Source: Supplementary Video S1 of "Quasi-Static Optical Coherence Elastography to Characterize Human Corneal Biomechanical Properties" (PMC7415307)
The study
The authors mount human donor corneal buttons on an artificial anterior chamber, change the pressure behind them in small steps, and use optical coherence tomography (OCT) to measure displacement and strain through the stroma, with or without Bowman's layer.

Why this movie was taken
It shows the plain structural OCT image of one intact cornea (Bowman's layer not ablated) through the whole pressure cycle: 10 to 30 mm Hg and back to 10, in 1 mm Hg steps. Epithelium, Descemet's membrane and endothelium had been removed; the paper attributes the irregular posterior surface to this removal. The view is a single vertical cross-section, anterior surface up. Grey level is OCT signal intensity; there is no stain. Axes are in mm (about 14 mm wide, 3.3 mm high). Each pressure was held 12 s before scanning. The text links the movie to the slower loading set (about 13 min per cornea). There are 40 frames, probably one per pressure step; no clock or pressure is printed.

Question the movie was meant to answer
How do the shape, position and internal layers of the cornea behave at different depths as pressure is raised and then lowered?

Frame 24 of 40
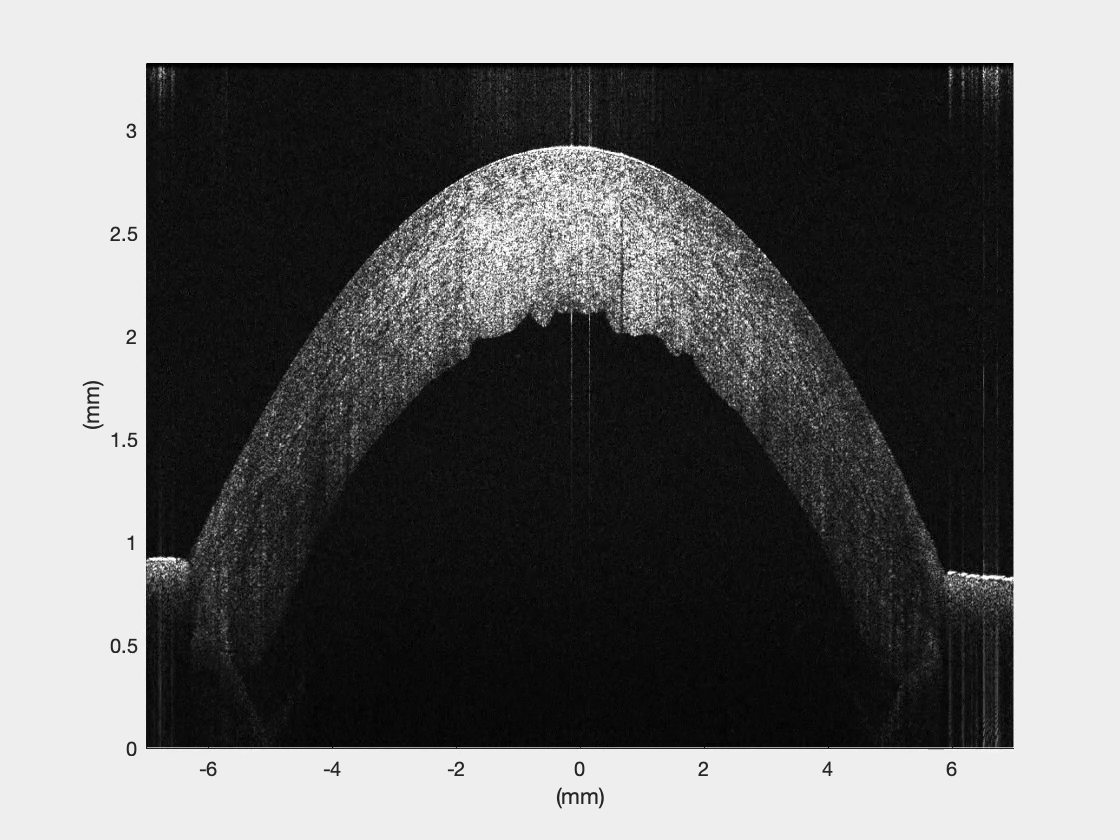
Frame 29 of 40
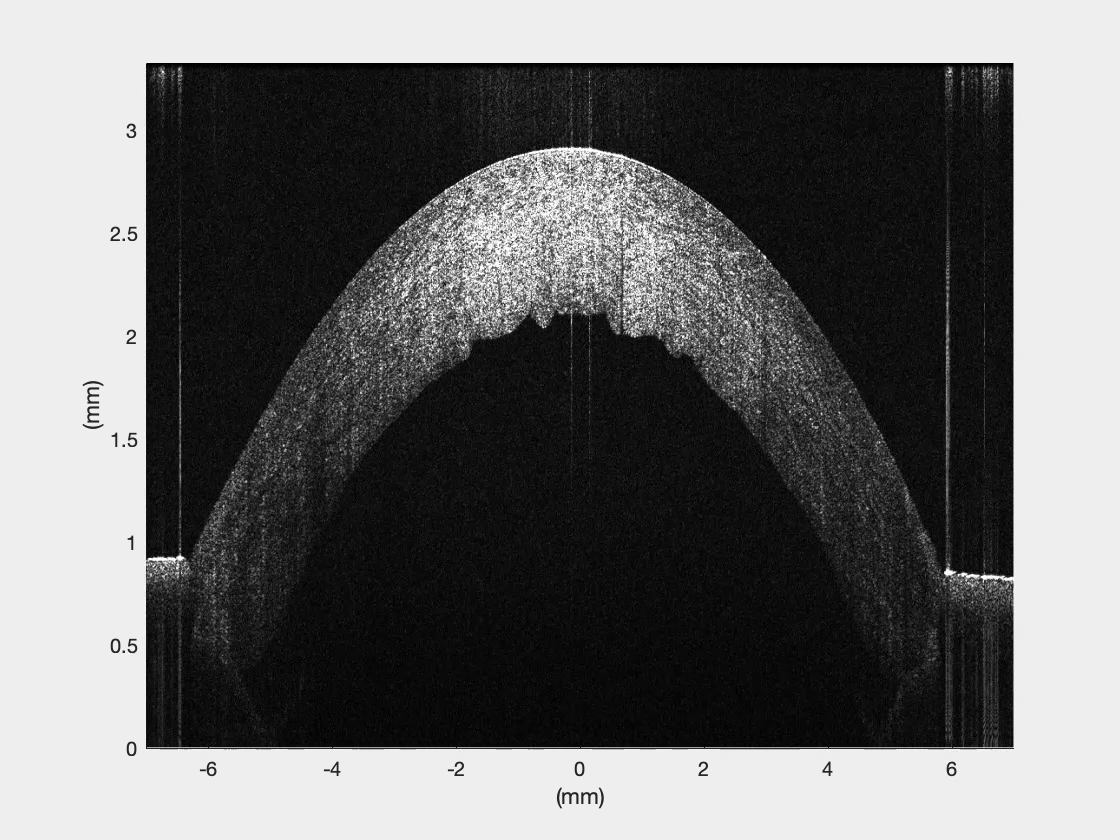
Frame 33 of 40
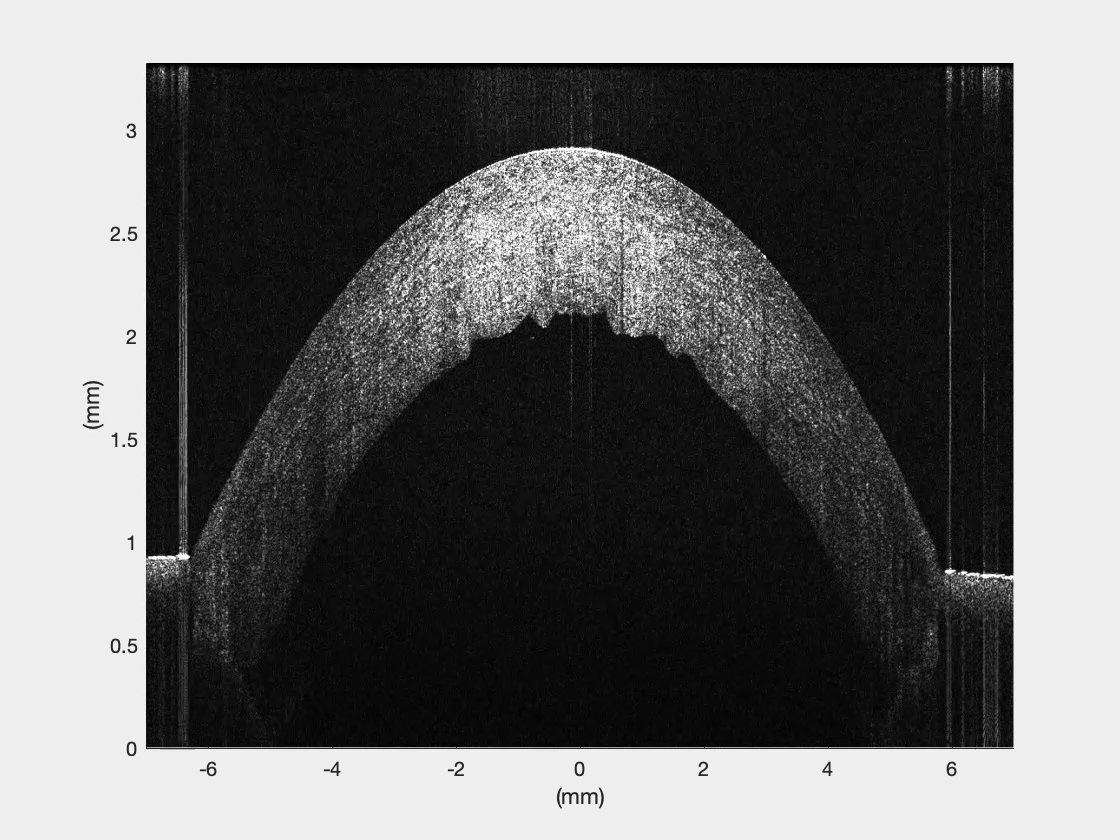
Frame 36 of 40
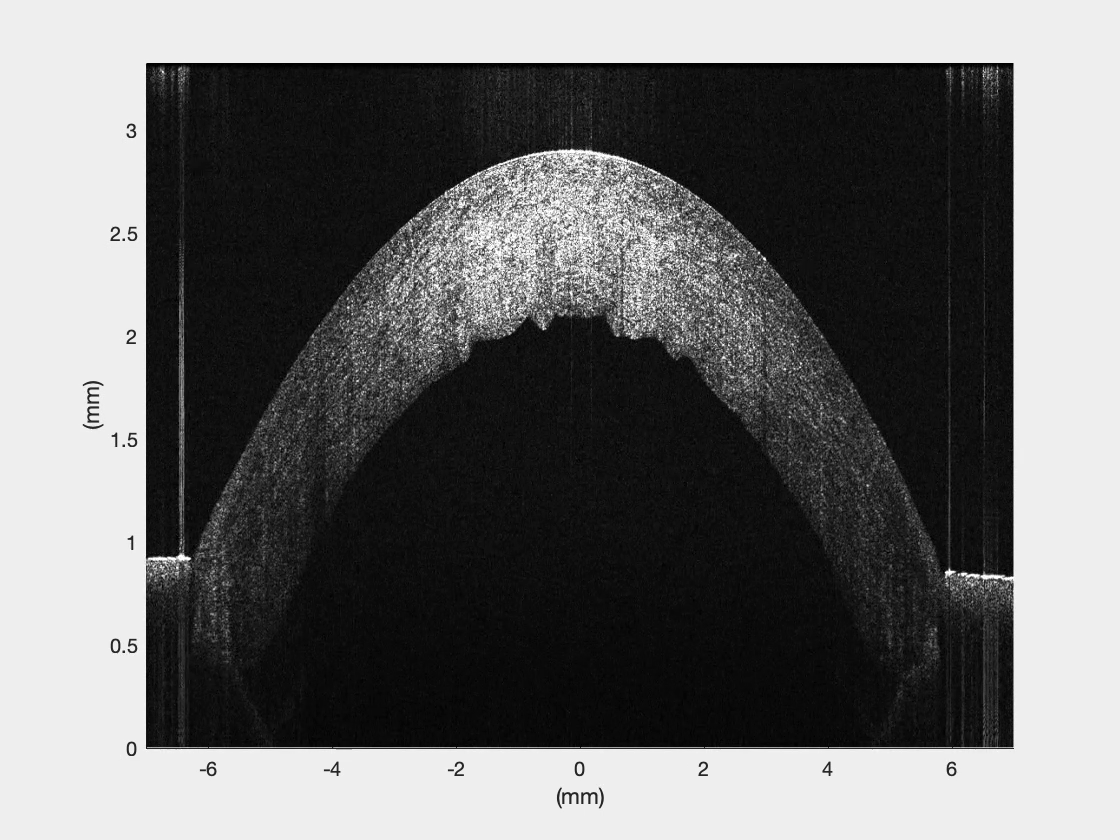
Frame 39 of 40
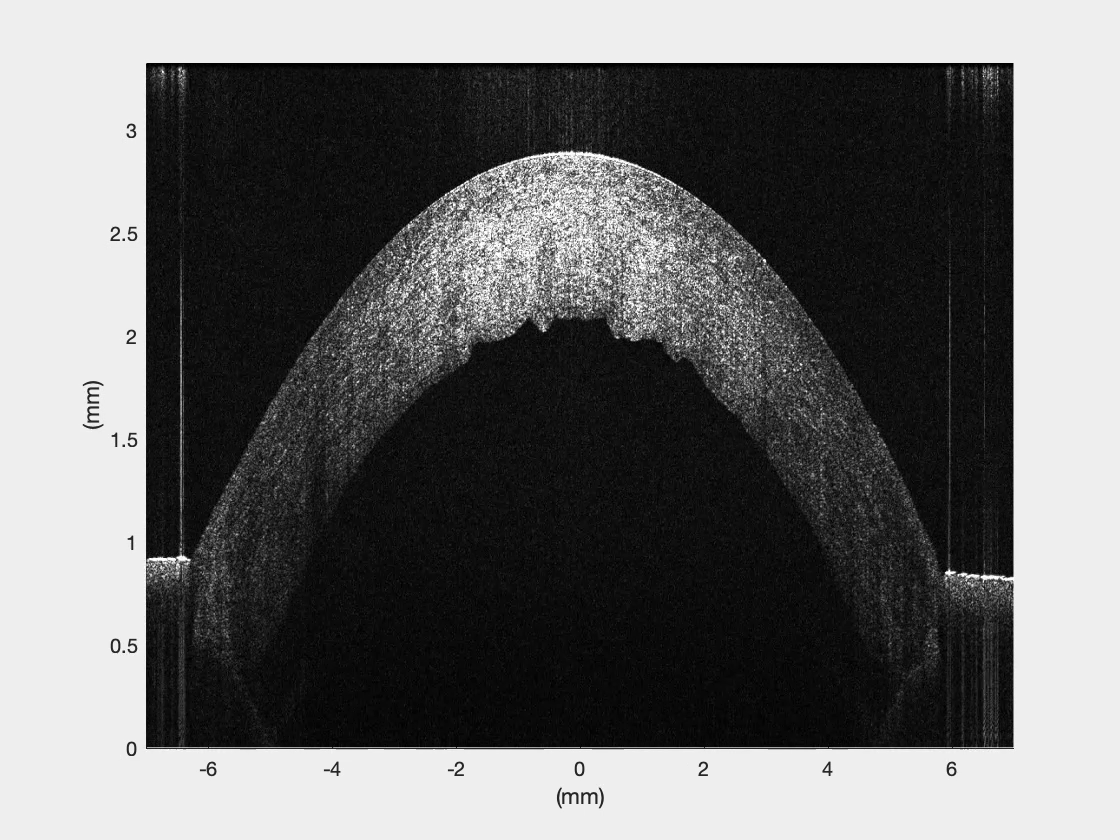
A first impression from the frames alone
Anterior half keeps thinning and posterior half keeps thickening through unloading, in near-equal and opposite amounts. The notes' measurements give about 20 µm more anterior loss and 19 µm more posterior gain from peak to end, while total thickness stays almost fixed as pressure falls. An elastic response should have reversed. Inference: water or matrix is moving from front to back inside the stroma with little net exchange, as in an anterior stroma compacting or drying over a posterior stroma free to swell without its barrier. The equal and opposite changes also fit a warning: a mid-depth speckle marker that slowly drifts relative to the tissue would give exactly this pattern with no real transfer.

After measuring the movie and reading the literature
Front of cornea thins while back swells
In one donor cornea on a pressure chamber, the front half kept thinning and the back half kept thickening after pressure was lowered; the source paper already plots this, and slow drying in front with swelling behind is a likely but untested cause.

The cause of this effect cannot be tested here: there is one cornea, one pressure cycle, and no constant-pressure or humidity control. What can be tested is whether the effect is real.

The cornea is a swollen donor button, stripped of epithelium in front and of Descemet's membrane and endothelium behind. Its front faces air and its back faces chamber fluid. Speckle tracking at 11 depths shows the mid-stroma rising further than either face as pressure goes up, and returning less than either face as pressure comes down. The anterior half thins by 33 µm up to the peak and by another 20-22 µm afterwards. The posterior half gains 22 µm and then 13-17 µm more. The anterior half thins in 39 of 39 steps; the posterior half gains in 33 of 39 by its edge and 39 of 39 by speckle alone. Ten of ten positions across the central 7 mm agree on unloading. "Equal and opposite" is only roughly right: the loss exceeds the gain, and over the whole cycle it is 53 against 36 µm.

The first reader's warning about a drifting marker does not hold. Tracking over one, two and four frames agrees, direct matching from frame 21 to 40 agrees, and synthetic sequences show neither a false pattern nor a hidden elastic recovery. The paper's phase-based strain has the same signs.

The thickness change follows elapsed time: one relaxing curve fits within 1 µm, pressure alone misses by 14-20 µm, and the slope does not break unusually at frame 21. A small pressure part, up to about 5 of 33 µm in front, remains possible. Drying in front with swelling behind is the best reading; porcine eyes with no pressure cycle show the same opposed strain from osmosis. Creep begun by loading remains a real rival. Internal transfer of water from front to back is not shown, since separate exchange at each surface does as well and total thickness fell.

The finding is not new. The source paper reports that strain kept its sign during unloading, plots it in Figures 3B, 4 and 5, points to this video for the odd mid-stroma, and suggests chamber fluid and air exposure. An earlier porcine study by the same first author reports it too. What is added here is a thickness balance in one cornea, using a posterior surface the authors did not segment. As inference, it supports caution about elastic moduli taken from these strains. Score low.

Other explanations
1. Viscoelastic or poroelastic creep set off by loading, about 25%. For: rates decline with time; slower runs strain more. Against: no sign change on unloading, no unusual slope break at frame 21, anterior still -0.92 µm per step at the end. Needed test: constant 10 mm Hg hold; cannot be run here.
2. Speckle marker drift relative to tissue, under 5%. Tested by interval closure, direct matching and synthetics; also the paper's phase-gradient strain, a separate measure, has the same signs.
3. Elastic response to pressure, under 5% as main cause. Predicts reversal; pressure alone fits to 14-20 µm. A minor elastic part is allowed.
4. Refractive-index change with hydration: small contribution, not separable, itself a hydration effect.
5. Stage drift: moves all depths together, so cannot give opposed change. Absolute motion is less sure: left holder tracking jumped about 5 px, right stayed within about 1.5 px, NCC 0.7-0.9.

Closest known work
Nearest: PMC7415307, the source (opened, read in full): same finding, same video, same osmotic suggestion. Left as new: only the thickness balance in one cornea.
PMC7004960 (opened, passages): porcine globes, 5 mm Hg cycles; anterior compression, posterior expansion, strain continuing as IOP falls; osmotic swelling and creep discussed, not separated. Differs in species, whole globe, range.
PMC11258322 (opened, passages): porcine, no pressure cycling; dextran 7% in front gives anterior shrinkage and posterior expansion, crossing about 55% depth. Differs in liquid rather than air in front.
PMC5745104 (opened, passages): OCT deformation velocity in deswelling human donor corneas, with and without endothelium and Descemet's membrane; no inflation.
PMC4232387 (opened, passages): human globe inflation and creep; posterior cornea lacks immediate recovery on release; no internal depth tracking.
PMC8634479 (opened, passages): in vivo ambient-pressure OCE; does not test this.

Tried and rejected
A first off-centre test misplaced the posterior edge because bright vertical streaks extend below it; discarded and redone. A first left-holder edge measure was noisy, replaced by correlation, still only fair. Direct matches across loading (1 to 21, 1 to 40) fell near the noise floor at many depths and were not used. Brightness by depth showed no clear trend. Step-to-step residual strain did not follow the irregular step-to-step motion of the cornea (r 0.03 to -0.17), a weak test because steps are noisy.

